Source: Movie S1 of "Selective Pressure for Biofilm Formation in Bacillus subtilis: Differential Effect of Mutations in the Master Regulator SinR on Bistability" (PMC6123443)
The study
The authors film single Bacillus subtilis cells growing in microfluidic chambers to follow motility and biofilm gene expression, compare wild type with a mutant lacking the phosphodiesterase YmdB, and study the regulator SinR.

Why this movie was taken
It is the wild-type recording (strain GP2130); a separate movie shows the ymdB mutant. The flagellin gene hag is deleted so that cells cannot swim. CFP reports activity of the hag promoter (motility genes) and YFP that of the tapA promoter (biofilm genes). Phase contrast, CFP and YFP are merged in one panel; blue is presumably CFP and green YFP, but the caption gives no colour key. Cells grow at 37°C under a continuous supply of LB medium in a chamber of 80 by 90 µm. One image every 8 min for 512 min, according to the caption; the file's 69 frames do not fit this exactly. No clock is printed. Scale bar 10 µm.

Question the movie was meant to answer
Which cells show each reporter as the population grows, and does the signal in cells change over time?

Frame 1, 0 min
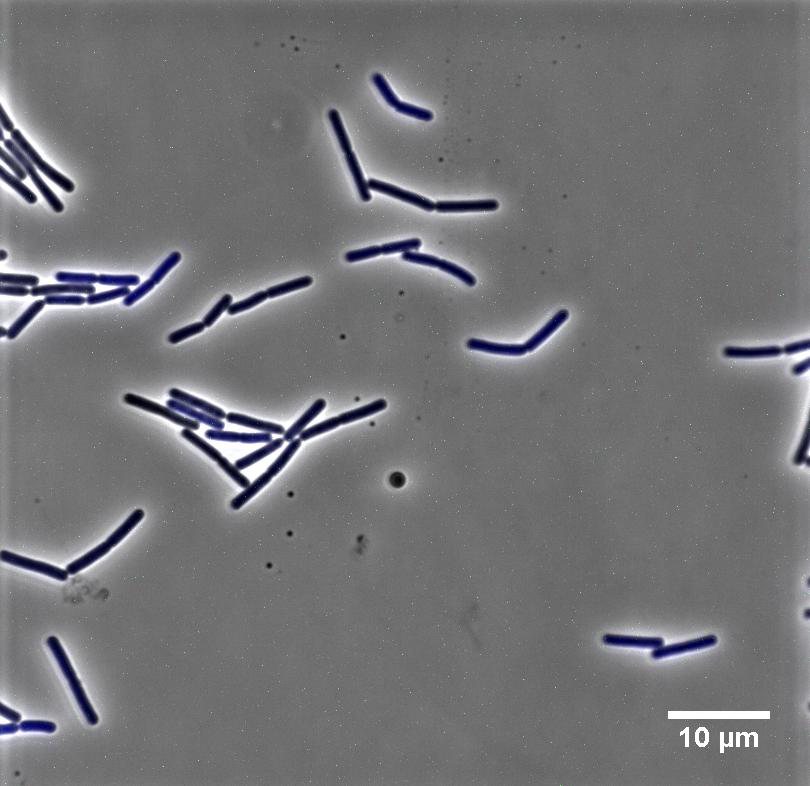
These *Bacillus subtilis* cells are genetically identical, yet each can commit to motility or to matrix production. In other work, the sigma factor SigD drives *hag*, the flagellin gene, while SinR represses the matrix operon that begins with *tapA*. SinI can antagonise SinR, and SlrR, when it accumulates, binds SinR, lifting matrix repression and helping shut down motility genes, so the circuit behaves like a switch. YmdB is needed for normal biofilm gene expression. Here CFP reports *hag* promoter activity and YFP *tapA* activity; because *hag* itself is deleted, cells cannot swim and relatives stay close enough to follow. Fresh LB keeps the population growing, so the test is whether cells switch programmes without the starvation of a crowded culture.

At the start, the population is sparse and growing, as pairs and short chains of rods with visible division constrictions show. The *hag* reporter is on in most cells but graded: some are clearly bright and others almost dark, even within one cluster. Joined sisters often match, probably because they inherited similar reporter protein and regulatory state. No cell shows detectable *tapA* signal, so matrix genes appear off, although weak expression could be hidden in this merged image.

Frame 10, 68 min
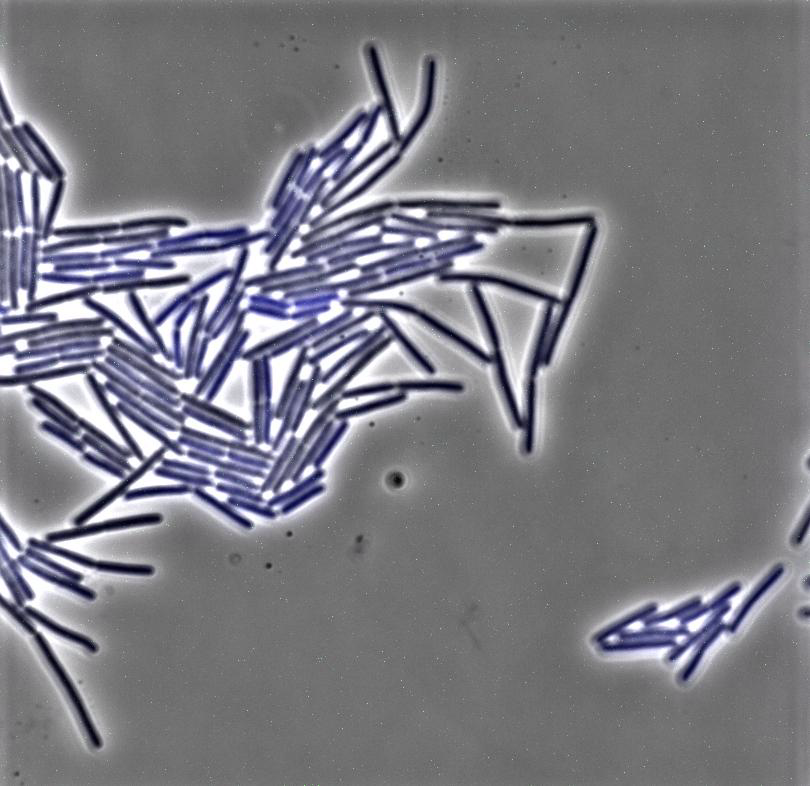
The population is in fast, well-fed growth, and motility is still the only programme visible, but families now part company in how strongly they run it. The isolated pair near the chamber's far side becomes a patch of about ten rods in 68 min, a doubling time of very roughly half an hour. As rods divide, sisters hinge at the shared pole into a V, then often fold side by side. Without flagella, descendants stay where they were born, so growth pushes separate families together into one patchwork colony.

Three families that start with nearly equal *hag* signal diverge. The isolated patch keeps about four fifths of it, while the two V-shaped outer families fall to a little over a third. Growth alone would dilute inherited CFP about fourfold, so the patch must be making more, whereas the V-shaped families have probably cut *hag* expression sharply and are mainly diluting what they inherited. All three divide under the same LB flow, so an inherited regulatory state is a likelier cause than medium. Bright and nearly dark groups also adjoin inside the colony; packing and focus make small differences there unreliable. No cell shows clear *tapA* signal, so crowding has not yet visibly triggered matrix expression.

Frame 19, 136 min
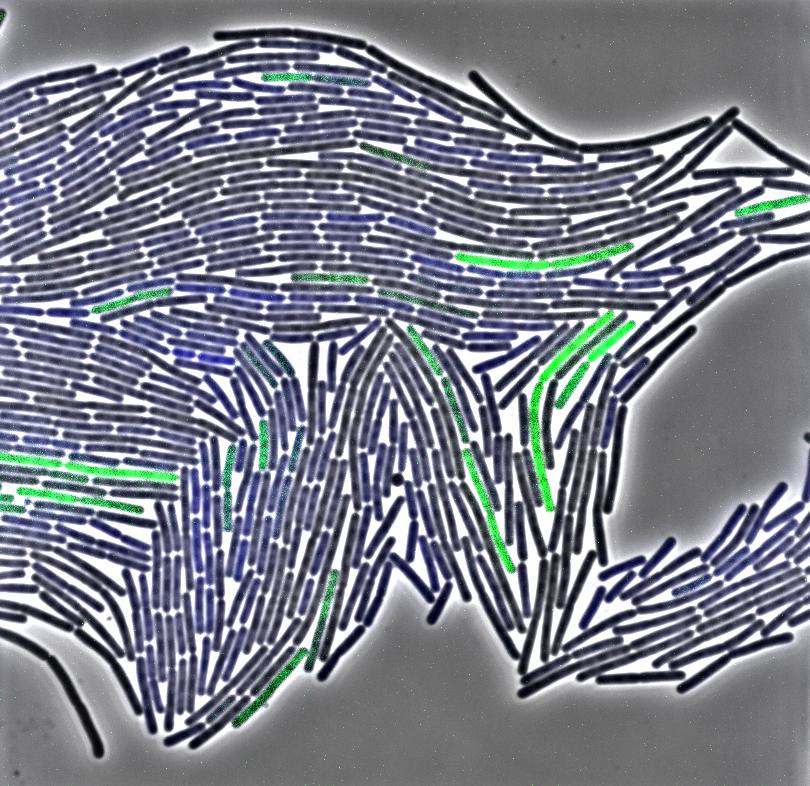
A few cells have now switched on matrix genes while most of their neighbours have not. *tapA* signal is first faintly visible at 83 min and clear by 90 min, in one cell of a dim-*hag* outer family, then appears in scattered families through 136 min. Once on, it climbs quickly: a cell in the upper band goes from faint at 105 min to bright by 113, and is now a bright joined pair. Since growth dilutes YFP, that rise means strong ongoing synthesis, as expected if SinR repression gives way abruptly, probably through SlrR feedback.

Cells touching these stay off under the same LB flow, and switching occurs both inside the colony and at its edge, so crowding or starvation alone cannot explain it; chance within each cell probably contributes. Joined relatives are often on together, suggesting inherited state. The brightest *tapA* cells show little *hag* signal, while some faint ones still carry CFP, perhaps left over from motility. They often remain end to end in chains, consistent with low SigD, which in other work drives the wall enzymes that separate sisters.

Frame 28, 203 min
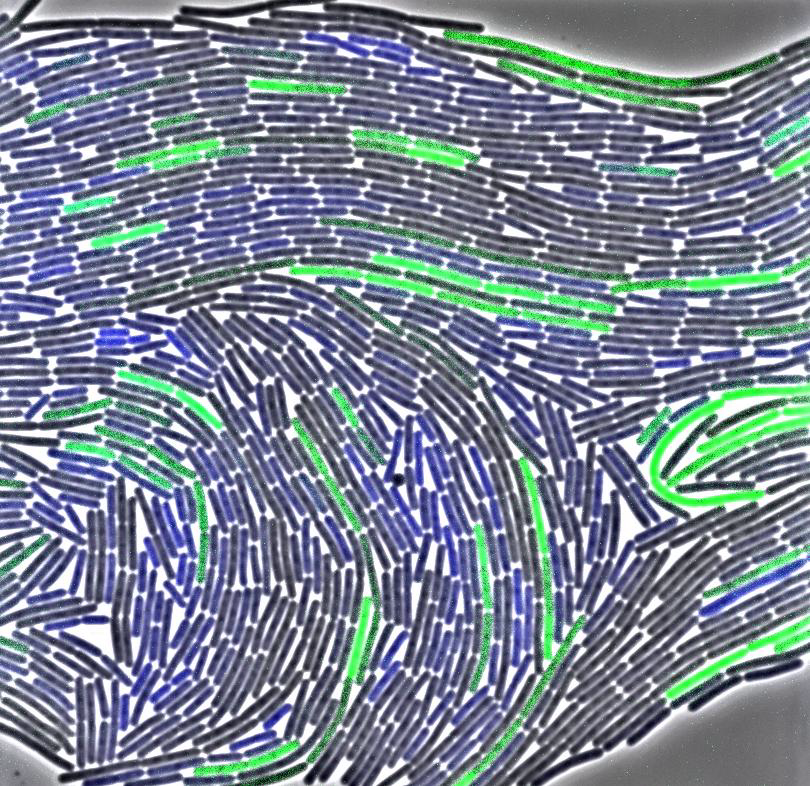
Matrix expression is now both spreading and, in some cells, ending: *tapA* behaves as a temporary state rather than a one-way commitment. Of the bright pair in the upper band, one sister fades from about 158 min and its descendants are dim at 203 min, while the other's line stays bright. If YFP is stable, promoter shutdown plus dilution by growth could explain the fall. Sisters therefore diverge despite shared inheritance and medium; SlrR is unstable in other work, so the SinR–SlrR switch may reset by chance.

New cells keep turning on. An outer chain dark for both reporters brightens gradually from 151 min, whereas a cell inside a *hag*-bright family goes from faint at 166 to bright by 181 min, so low *hag* activity in the family is not required.

Bright *tapA* lines grow as linked chains, one buckling into a hairpin as the free space closes. Many *hag*-bright cells are short, separated, jumbled rods, consistent with SigD-driven separation.

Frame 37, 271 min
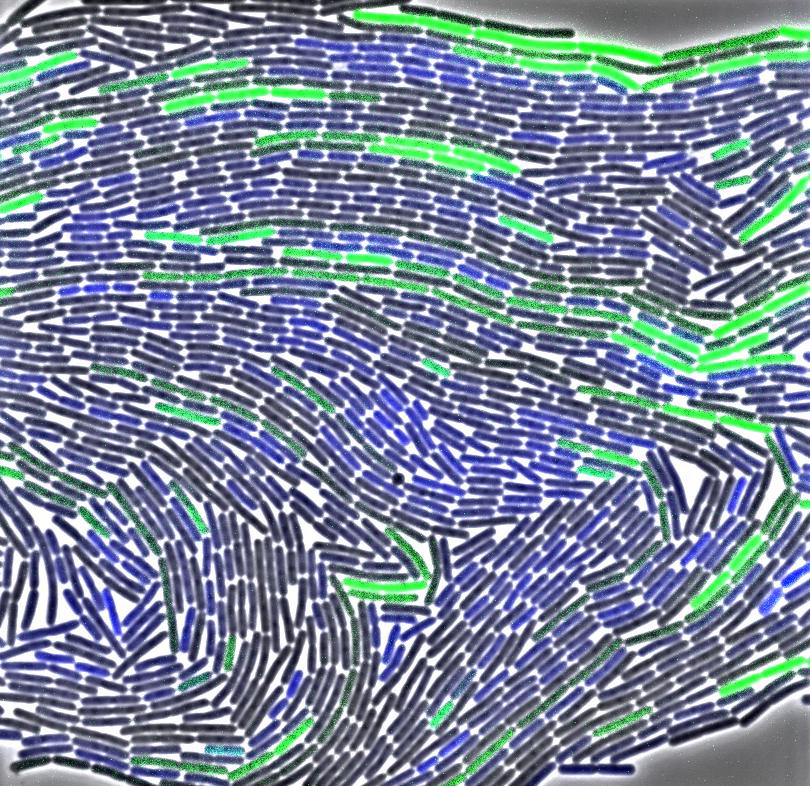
Matrix expression keeps turning over in single cells while the population goes on growing, so *tapA*-on cells remain a minority. The two bright chains in the upper band hold their signal to about 226 min, then much of their length fades by 271 min, while cells at one end stay bright. In the lower colony, one linked chain becomes a string of bright and dim cells: a middle stretch dims by 241 min while its neighbours stay bright. Neighbours in one chain share ancestry and LB flow, so the SinR–SlrR switch probably resets independently in each cell.

New activation offsets these losses: an upper-band cell appears faintly at 248 min and is bright by 271, and the chain on the upper colony edge brightens further.

Growth is not steady. The colony's expansion drops to roughly half between 218 and 248 min and partly recovers by 256-271. Average *hag* signal rises by about a third from 226 to 256 min, most visibly in the central patch, then levels off, so slower dilution of CFP probably contributes alongside continued synthesis.

*tapA* chains bend into sharp folds at cell junctions, suggesting partners remain attached. The hairpin family is carried out of view, so its loss is not shutdown. No fading *tapA* line clearly regains *hag* yet.

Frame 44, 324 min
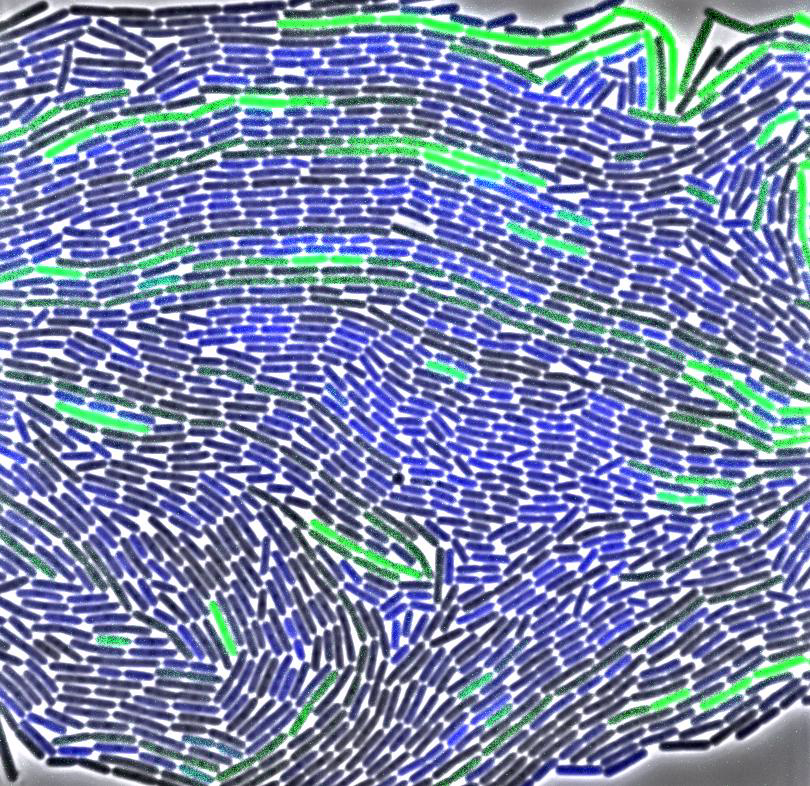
The *hag* programme strengthens across the population while growth falters. Average CFP in cells rises by about half between 286 and 324 min, starting at about 294, with the central families brightest and many lower-colony rods still dark. Over the same time the colony's expansion falls from about 5-9% per frame interval at 256-286 min to 1.5-4% at 294-316, then picks up to about 5% at 324. Slower dilution would let CFP accumulate at an unchanged synthesis rate, so brightening need not mean higher SigD activity. A passing dip in nutrient supply could explain the slowdown, though nothing here reports it.

Despite this, *tapA* does not spread as a wave. It still switches cell by cell: a dim lower-colony cell is bright by 301 min, and a faint cell beside the central patch brightens while carrying both reporters, so high *tapA* does not require CFP to be gone. Meanwhile a bright upper-band cell divides into dimmer daughters, and the arching lower chain fades, consistent with shutdown and dilution.

The *tapA*-bright edge chain buckles deeply into free space but stays linked, showing growth compressing attached cells.

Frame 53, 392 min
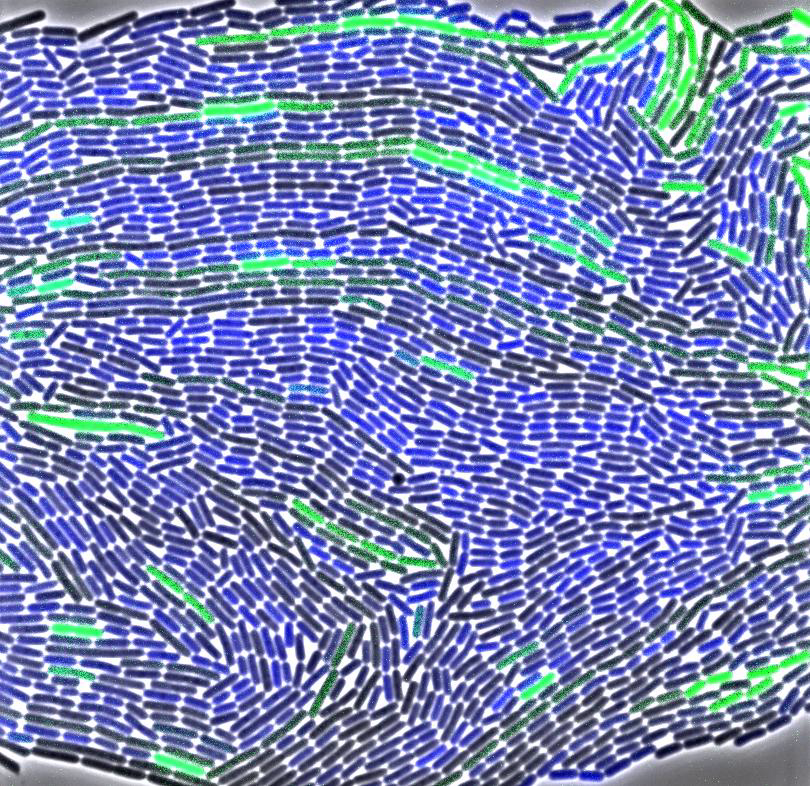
Growth stops, then restarts only feebly, and *hag* signal tracks these changes. The colony expands by about 4-7% per frame interval up to 346 min, while average CFP stays level. It slows abruptly at 354, stands still at 361-369, and creeps by about 1% per interval from 376 to 392. CFP rises by nearly a quarter during the arrest and then levels off. So sudden a stop everywhere at once, followed by a weak restart, suggests an interruption in supply more than gradual crowding, though jamming could also limit outward movement.

The *hag* rise now includes many formerly dim lower-colony families, though dark rods persist. Slower dilution retains CFP but cannot raise its concentration, so these cells are probably still making it, consistent with active SigD; sharper contrast during the arrest may exaggerate the step.

*tapA* activation stays sparse. Lower-colony cells, faint at 324, become bright by 346-361, and a *hag*-positive upper-band cell goes from faint at 339 to clearly positive for both reporters by 354, probably catching overlap of old CFP and new *tapA* expression. Most bright *tapA* cells hold their signal after 361; with little dilution, stable YFP could persist after promoter shutdown, so the reporter now reveals switching off poorly.

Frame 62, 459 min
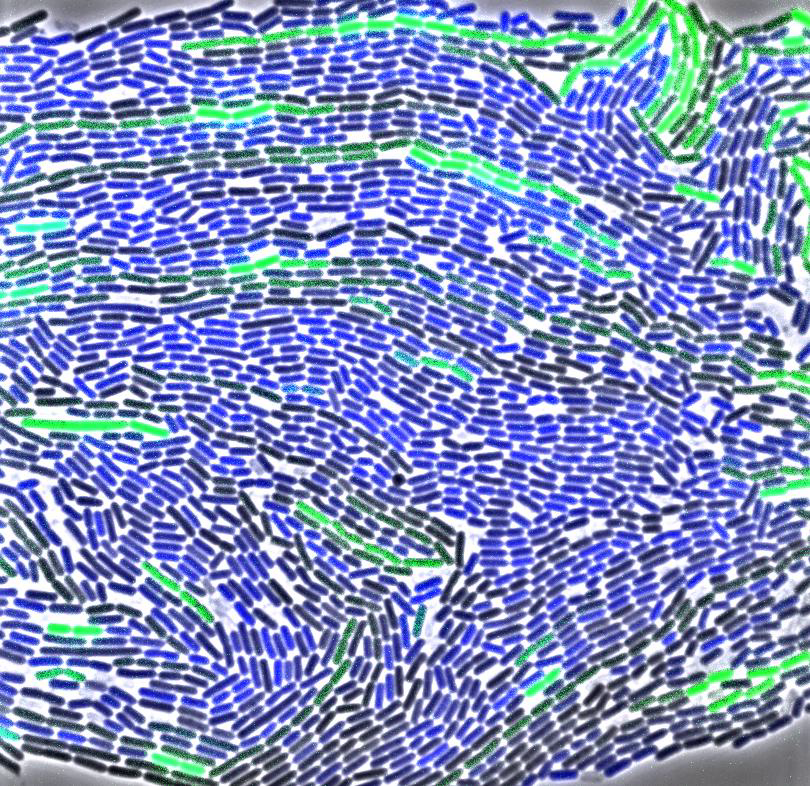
Growth now gives way to shrinkage and probably some cell death. Expansion of about 1% per frame interval continues to 414 min, then is zero from 422. From then on the tight packing loosens, with cavities opening among rods that filled those places minutes earlier and pale residue in several, which suggests lysis. Surviving rods occupy less area and stand more separated while staying in place, as expected if they lose some volume. Failing nutrient supply is a plausible cause. In other work, starving *B. subtilis* can lyse by autolysis or kill siblings with Spo0A-controlled toxins, but neither mechanism is shown here.

*hag* signal still climbs in the motionless cells, by roughly a tenth in the same rods between 414 and 444 min, then turns slightly downward by 459. With no dilution to relieve, that gain implies some late CFP synthesis or maturation, although contrast also changes as packing loosens. The *tapA* pattern is almost frozen: bright families keep nearly constant signal, and a weak, diffuse rise among negative cells makes no new bright family. So even this apparent stress does not switch the population to matrix production within the interval; lasting signal may be stored protein rather than active promoters.

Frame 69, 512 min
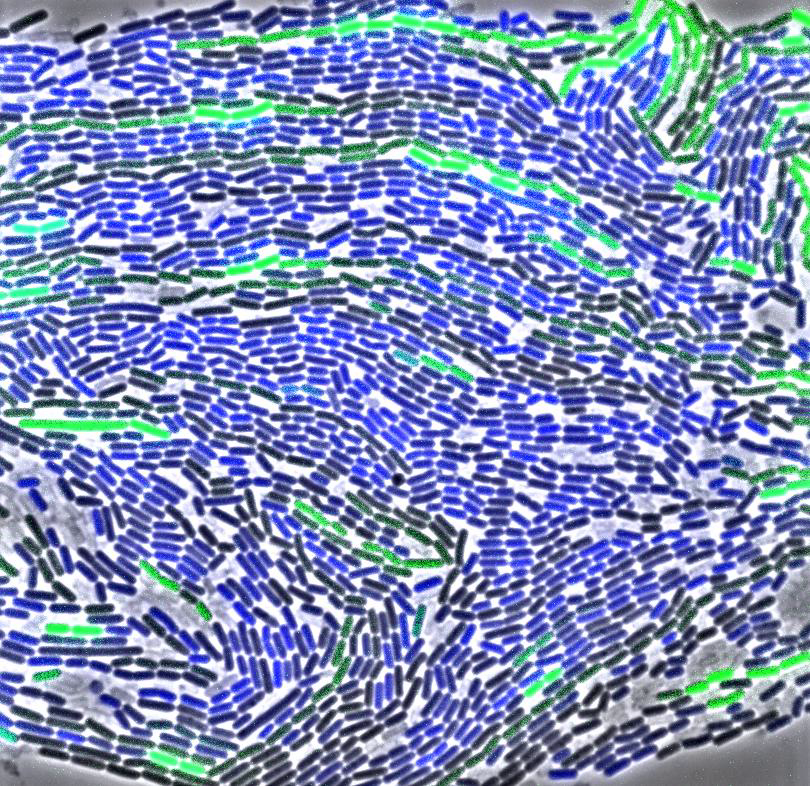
Cell loss is now the main process, and it probably reflects lysis spreading locally. Cavities in the lower colony widen from about 474-482 min and fill with grainy residue where rods lay, while surviving rods barely move; smaller gaps open elsewhere. This clustering could mean that dying cells release autolysins or toxins that harm neighbours, or that these places share worse conditions.

The losses are uneven. Of rods present at 444 min, more than a tenth of *hag*-positive and dark ones have gone by 512, against only one or two of about 140 bright *tapA* rods, fewer than among their immediate neighbours. Matrix or attachment in chains could protect them, or their state could carry toxin immunity; low SigD-driven autolysin alone fits poorly, because *hag*-dark rods are lost too.

Protection is not complete. One member of a bent *tapA* pair vanishes between 467 and 474 min while its partner persists, and one segment of the diagonal *tapA* chain turns dark between 504 and 512. Without growth to dilute YFP, so abrupt a loss suggests a breached envelope leaking protein, not promoter shutdown.

No new *tapA* family appears. Intact *hag* cells and *tapA* cells both dim by roughly a tenth or less from 444 min, as slow protein loss or bleaching would do, so this is not evidence of a programme change.

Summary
*Bacillus subtilis* uses a SinR–SlrR switch, known from other work (PMC10134886), to control matrix production and chaining; here motility and matrix programmes run side by side in one growing clonal population. From 0 to 68 min, fast-growing cells show graded, family-like *hag* activity and no detectable *tapA*; some outer families lose nearly two thirds of their *hag* signal while an isolated patch keeps most of it. From 83-90 min, scattered cells switch *tapA* on, some going from faint to bright within about 8-15 min, while touching neighbours stay off. From about 158 min, some bright lines fade as others activate. By 271 min single chains carry bright and dim members, so relatives probably reset independently. *tapA* cells stay a minority, mostly in linked chains with little *hag* signal. Growth then falters in steps, at 218-248, 294-316 and 354-369 min, and average *hag* signal climbs around each slowdown and levels off when expansion resumes. Expansion ends at 422 min; packing loosens and cells disappear, probably by lysis, with bright *tapA* cells lost much less often than others.

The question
The movie answers this partly: clearly for *tapA*, less so for *hag*. Most cells show *hag* reporter at graded levels from 0 min, and some families stay dark. *tapA* appears in scattered cells and their descendants, clear at 136 and 271 min, mostly where *hag* is low, though a few cells carry both. Signal in cells does change: *tapA* switches on (83-136, 166-181, 248-271 min) and fades in growing lines (158-203, 226-271 min), so expression is probably temporary. *hag* falls in some families before 68 min and brightens broadly from 226 to 444 min, in steps. No line was clearly followed from *tapA* back to *hag*. Stable reporters hide shutdown once growth stops. YmdB's role needs the companion *ymdB* mutant movie, where *tapA* is on in only very few cells although *hag* becomes strong.

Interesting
1. Cells disappear in local clusters after 422 min, leaving grainy residue by 512 min. Of rods present at 444 min, 11-13% of those without bright *tapA* have gone by 512, but only one or two of about 140 bright *tapA* rods. Matrix, chain attachment or toxin immunity could protect them. I am fairly sure of the difference, unsure of the cause; *tapA* cells also lie mostly in the less affected upper colony, though their immediate neighbours die more often. Propidium iodide, faster flow, and autolysin, matrix or *skf/sdp* mutants would test it.

2. Some families stay dark for both reporters, at 271 and 392 min for example. They could be a third state, or cells between programmes. Moderately sure, because phase contrast hides weak signal. Separate-channel quantification with lineage tracking and an SlrR reporter would help.

3. *hag* signal rises as growth slows, where a spread of *tapA* might be expected. In a published model, slower growth also raises SinR relative to SlrR and so opposes *tapA* (PMC10134886). The stepwise timing points to slower CFP dilution, but continued synthesis is needed too. In the *ymdB* mutant movie *hag* also rises steadily while cells still appear to grow, so stalled growth is not required. Fairly sure of the rise, not of increased promoter activity. A short-lived reporter, or growth slowed deliberately, would separate these.

